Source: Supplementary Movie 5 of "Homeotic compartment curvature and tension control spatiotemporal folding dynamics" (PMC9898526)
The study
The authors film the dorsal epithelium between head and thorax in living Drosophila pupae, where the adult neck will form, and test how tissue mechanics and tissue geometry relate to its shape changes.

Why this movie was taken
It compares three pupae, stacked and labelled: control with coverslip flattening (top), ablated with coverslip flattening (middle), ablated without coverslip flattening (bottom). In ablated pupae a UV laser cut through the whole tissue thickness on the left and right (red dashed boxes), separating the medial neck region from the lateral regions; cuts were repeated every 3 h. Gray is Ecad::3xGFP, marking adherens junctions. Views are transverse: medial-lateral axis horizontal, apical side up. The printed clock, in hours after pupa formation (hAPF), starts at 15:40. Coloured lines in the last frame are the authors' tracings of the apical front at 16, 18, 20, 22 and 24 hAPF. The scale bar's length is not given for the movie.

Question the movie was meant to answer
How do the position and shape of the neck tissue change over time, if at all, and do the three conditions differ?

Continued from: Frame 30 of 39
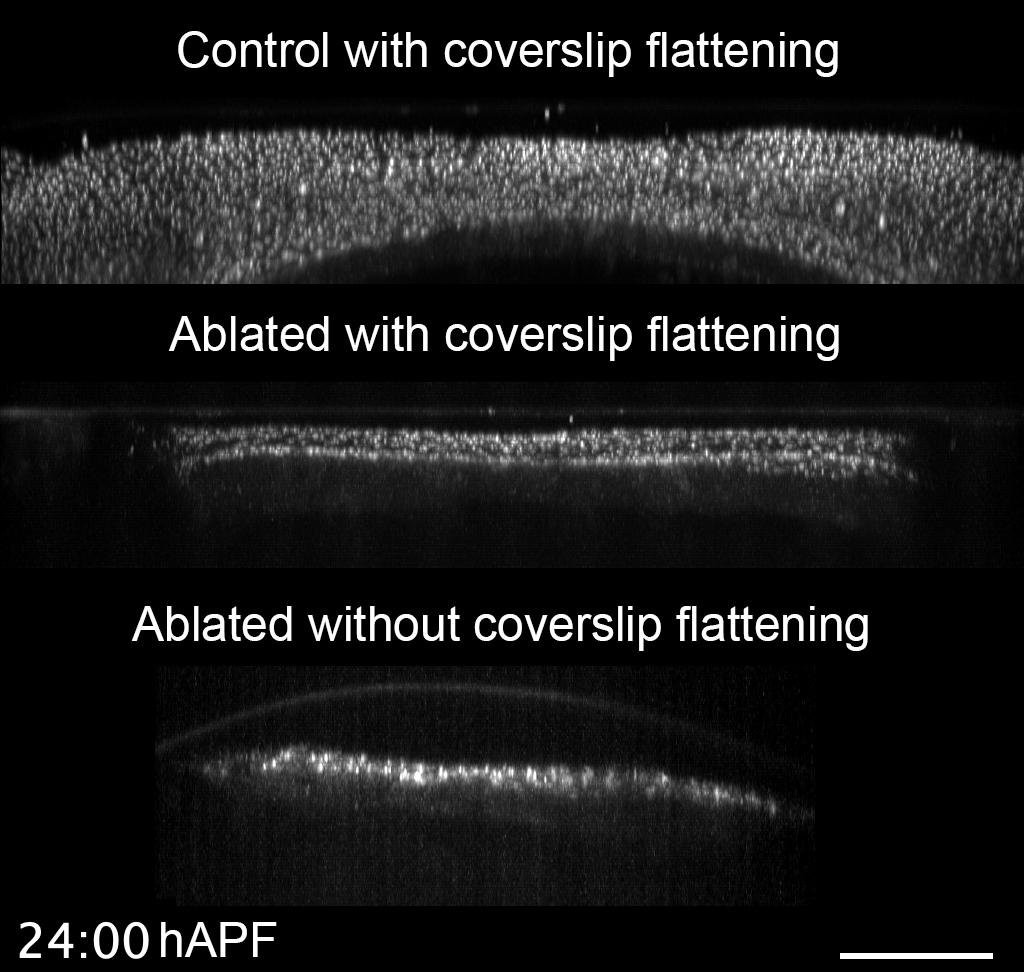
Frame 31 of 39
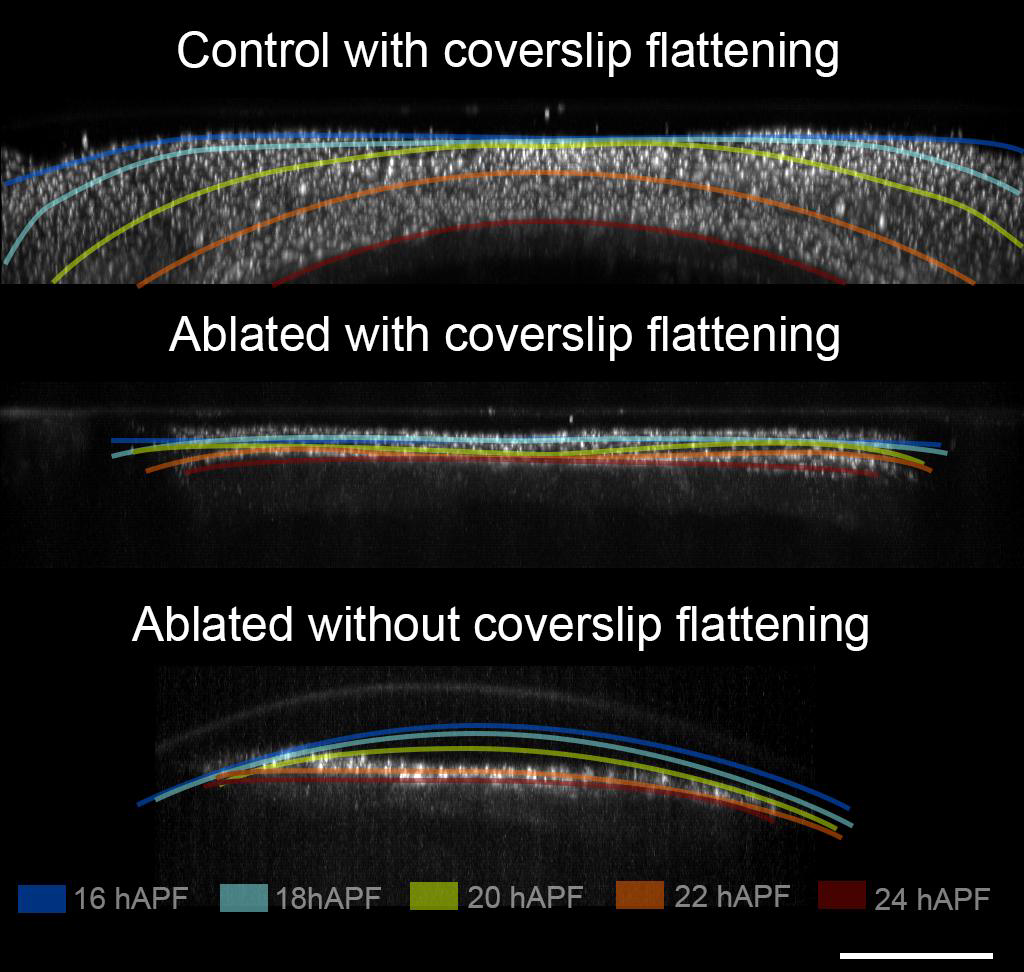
The tissue has not moved: this is the 24:00 view again, with the authors' front tracings. They show the intact neck invaginating as a wave from flank to midline. The control's flanks descend from 16 hAPF, while its crest barely moves until 20, then sinks faster in 22–24 than in 20–22. That order supports curvature spreading inward and letting tension along the intact sheet pull each newly curved part down, although a late local force at the midline remains possible.

The isolated flattened front drops only about a quarter as far at the midline, mostly between 18 and 20, and the piece shortens, probably through retraction and recutting. The unflattened crest, cut in the same way, sinks from 16 onward and ends at roughly two-thirds of the control's crest descent. Until 20 it falls several times further than the control's flat midline. Cutting alone therefore does not stop inward movement; cutting tissue that has no curvature does. Its surface junctions sink late as well, so part of the final descent may be settling. Lateral attachment probably matters by bringing curvature to flattened tissue and by keeping arched tissue curved. All of this rests on one pupa per condition.

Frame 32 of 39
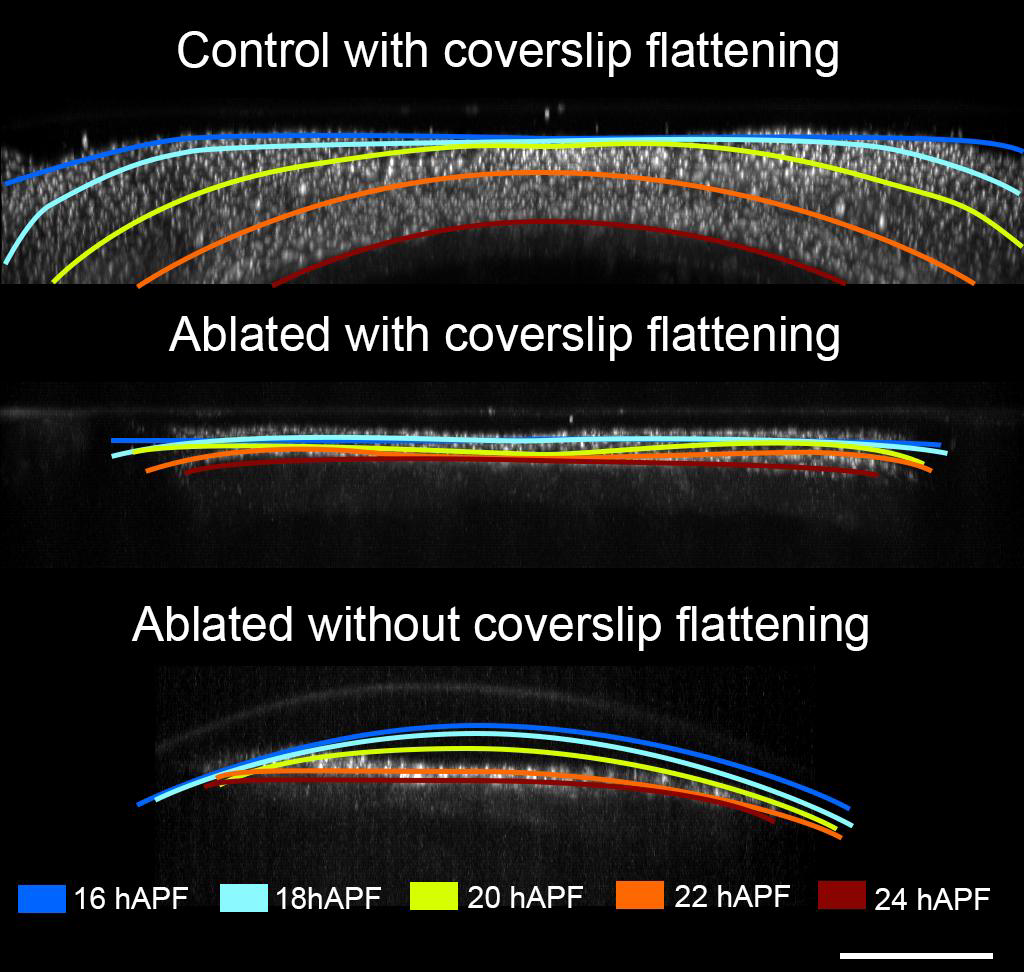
The tissue has not moved: this is still the 24:00 view, with the authors' tracings now fully drawn, so it adds no new cell behaviour.

The tracings do show that the conditions differ in timing as well as depth. The intact neck's crest accelerates after 20 hAPF while its front stays arched, as expected if tension along an anchored, curved sheet keeps supplying inward force. The unflattened isolated crest sinks fastest between 20 and 22, then slows by more than half; over the same hours its radius of curvature roughly doubles from its starting value. An inward force equal to tension times curvature should fade in just this way, even if tension stays high. Its descent looks uneven, with one side hardly moving, but the cuticle line above it tilts in the same sense. Measured from the cuticle, the piece sinks most at its centre and on both sides by less, so tilt of the whole pupa explains much of the difference.

The control's deepest flanks leave the imaged depth from 20 hAPF, so its full invagination is greater than the traced part.

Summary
The neck epithelium is a sheet coupled by E-cadherin junctions. Medial-lateral tension in such a sheet should push inward only where the sheet curves; tension is not measured here. At 15:40 hAPF all three necks lie at the surface, flat medially under the coverslip and arched without it. The intact flattened neck sinks first at its curved flanks (visible by 17:20). By 21:20 the fold front has nearly reached the midline, restoring an arch, and the midline then sinks faster until 24:00. This order suggests that curvature spreads inward and lets tension pull each newly curved part down.

Lateral cuts separated the medial tissue from its curved flanks. The isolated flattened piece formed a shallow double layer of junctions and dropped about a quarter as far at its centre as the control. The isolated arched piece sank about two-thirds as far. It moved well before the control's midline, its deep front led its surface junctions until about 22:20, and it slowed as its radius of curvature roughly doubled.

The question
Largely answered. Position and shape change in all three pupae, and differently. The intact neck folds deeply from flanks to midline (frames 10, 22, 30 and the tracings in 32). Cutting under flattening nearly abolishes this, but the same cuts in arched tissue do not, so neither wounding nor lost attachment alone explains the arrest. The authors report that medial-lateral tension stays high in severed flat tissue and that deepening speed scales with curvature times tension; a lack of curvature is therefore the best explanation. Their Supplementary Movie 4 supplies an intact unflattened pupa: its crest already sinks at 18–20 hAPF, when the flattened control's barely moves, which argues against a fixed late force at the midline. The isolated arch keeps pace with it until 20, then ends about half as deep (if the scale bars match) while the intact front stays arched. Attachment probably helps by maintaining curvature. One pupa per condition, unmeasured tension in these animals, changing fields and control flanks leaving the imaged depth limit the proof.

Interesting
First, the isolated flattened neck keeps a double layer of junctions through 24:00. Local apical constriction or head-thorax tension may start a furrow without curvature. Moderately sure; a head-thorax section with myosin imaging, or local myosin inhibition in isolated tissue, would test it.

Second, the isolated arch withdraws from a faint overlying line, probably cuticle, and after about 22:20 its surface junctions sink with the front. Loss of apical matrix attachment may add settling to folding. Cutting need not be the cause, because the surface also leaves its starting level in an intact, laterally flattened pupa (Supplementary Movie 4). The line itself rises, accounting for about a quarter of the widening gap. Uncertain; apolysis or body-fluid pressure could contribute. Label the apical matrix and measure depth from it.

Third, the control's surface junctions dip at the midline from about 23:20, after the deep fold arrives. The furrow may be drawing in head or thorax cells, but the intact unflattened pupa folds deeply without a dip, so detachment from the flattened cuticle is an alternative. Sure of the dip, unsure of its cause; track those cells, and cut between them and the neck to see whether the dip relaxes.

